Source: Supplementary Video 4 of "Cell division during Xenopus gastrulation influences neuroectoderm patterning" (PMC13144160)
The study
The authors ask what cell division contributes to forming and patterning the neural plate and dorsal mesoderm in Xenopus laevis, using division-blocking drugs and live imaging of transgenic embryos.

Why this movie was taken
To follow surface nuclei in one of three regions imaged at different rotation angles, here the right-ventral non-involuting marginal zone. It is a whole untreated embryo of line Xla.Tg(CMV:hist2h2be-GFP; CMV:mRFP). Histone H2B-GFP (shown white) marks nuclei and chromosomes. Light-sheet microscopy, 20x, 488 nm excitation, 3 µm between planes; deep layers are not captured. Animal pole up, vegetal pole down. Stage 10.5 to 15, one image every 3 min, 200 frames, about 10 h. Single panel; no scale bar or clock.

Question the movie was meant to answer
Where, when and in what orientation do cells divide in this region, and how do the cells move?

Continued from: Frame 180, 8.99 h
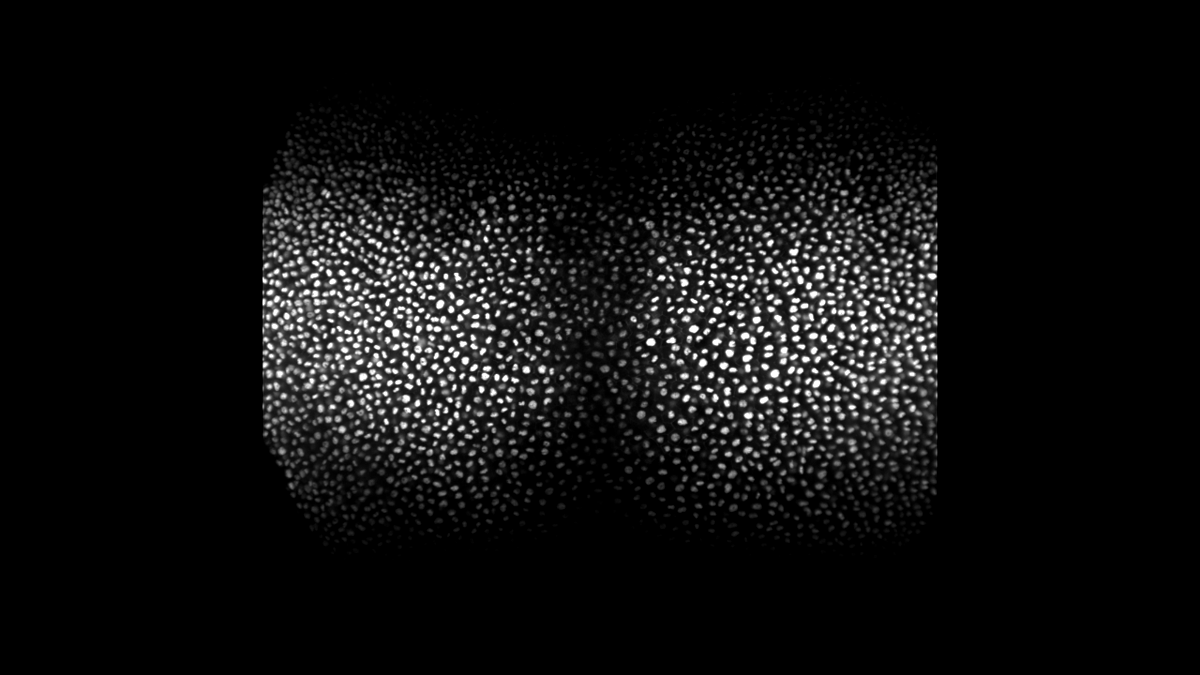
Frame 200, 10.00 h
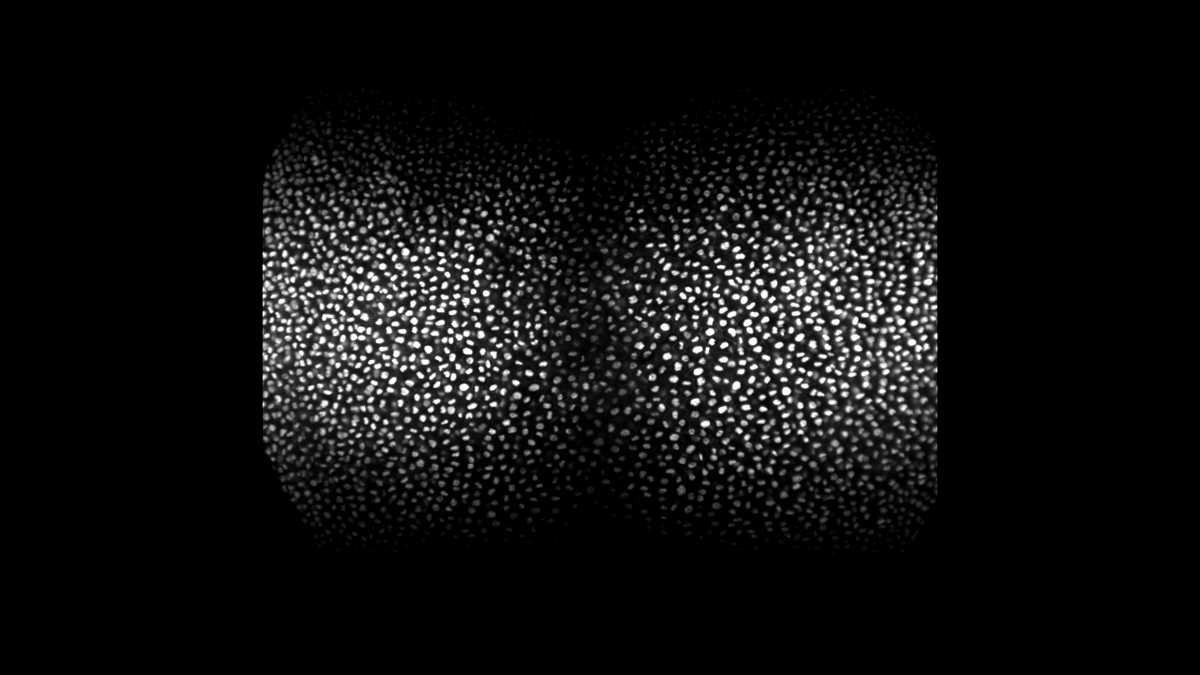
The epithelium keeps sliding dorsally while the embryo's roll nearly stops. On the ventral-side flank cells move only about one spacing vegetally but three to four toward the dorsal side, and those in the middle and on the dorsal-side flank move about six, neighbours keeping together. Cells at the dorsal edge still climb by about two spacings toward the animal pole, a remnant of the swing. The left-ventral side slides dorsally too in a companion view, and the dorsal face goes on narrowing around a now distinct neural midline. Bilateral convergence of this kind fits epidermis drawn dorsally by the closing neural plate, which in other work moves the surface ectoderm passively (PMC9340557), and argues against a new rotation axis; nothing here measures the pull itself.

The stretch continues: the sheet widens by a further 10% or so along the dorsal-ventral axis in the middle of the field, more toward the ventral side where curvature adds to it, and shortens slightly from animal to vegetal. Nuclei are now more elongated than at the start, and on both flanks their long axes tend to lie along this stretch. Mitotic figures stay rare and scattered, nuclear density barely changes and no gaps open, so division is not driving this movement.

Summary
This *Xenopus* surface epithelium first subdivides while stretching from animal to vegetal, then rolls with the whole embryo, then is drawn dorsally. At 0 h, large, well-spaced interphase nuclei surround scattered metaphase-like bars of H2B-GFP. Visible nuclei nearly double, from about 1,160 to 2,050, by 4.8 h and level off near 2,270 by 6.5 h, while nuclear area falls by about a third. That fits reductive division, in which cells split without regrowing, although deeper nuclei could add to the count. Over the first 5.5 h patches lengthen by roughly 30% from animal to vegetal and widen little, as epiboly predicts.

From about 3 to 8 h the ventral side moves vegetally by over 20 cell spacings, while the dorsal edge holds or climbs and the sheet pivots. Companion views, apparently of the same embryo, show the dorsal face climbing at the same time, so this is mostly whole-embryo rotation. From about 6.5 h the sheet increasingly slides dorsally and stretches along that axis, by 35-40% in mid-field by 10 h. No gaps open, so daughters are accommodated within an intact sheet.

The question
The movie answers most of this. Where: cells divide across the whole region without a wave, though near-simultaneous divisions of close neighbours exceed chance after about 1 h. When: at least 8-13% of cells divide per hour before 2 h, about 4% near 5 h and under 1% after 8 h; the dorsal-side flank divides earlier, the ventral side catching up by about 4 h. Orientation: mixed, with a weak animal-vegetal lean before 4.2 h (47% of division axes inferred from plates lie within 30 degrees of it, against 33% by chance) and none detectable later. Few daughter pairs could be measured, and they did not confirm the lean. Movement: animal-vegetal stretch, then rotation, then dorsal convergence. Division rates are minimum estimates, since brief or face-on mitoses are missed.

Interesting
1. The ventral-side flank keeps larger nuclei for hours, then catches up. Cycle timing may vary with position, perhaps following inherited cell size; clustered divisions suggest that relatives share timing. I am confident of the lag, less of its cause. Tracking lineages with a membrane marker would test whether larger cells divide later.

2. Larger round nuclei persist among smaller oval ones to 10 h. They could be cells that have divided fewer times, cells late in their cycle, or different cell types; some dim ones may lie deeper. The variation is clear, its meaning is not. A FUCCI-type cycle reporter, with depth-resolved nuclear volumes and later fate markers, would separate these.

3. The late dorsal slide stretches the sheet and aligns nuclei with it when almost no cell divides. Both sides of the embryo converge, so I favour passive pull by the neural plate, as shown for *Xenopus* surface ectoderm (PMC9340557), over rotation. Blocking neural convergence, or cutting the sheet beside the neural fold, would test it.

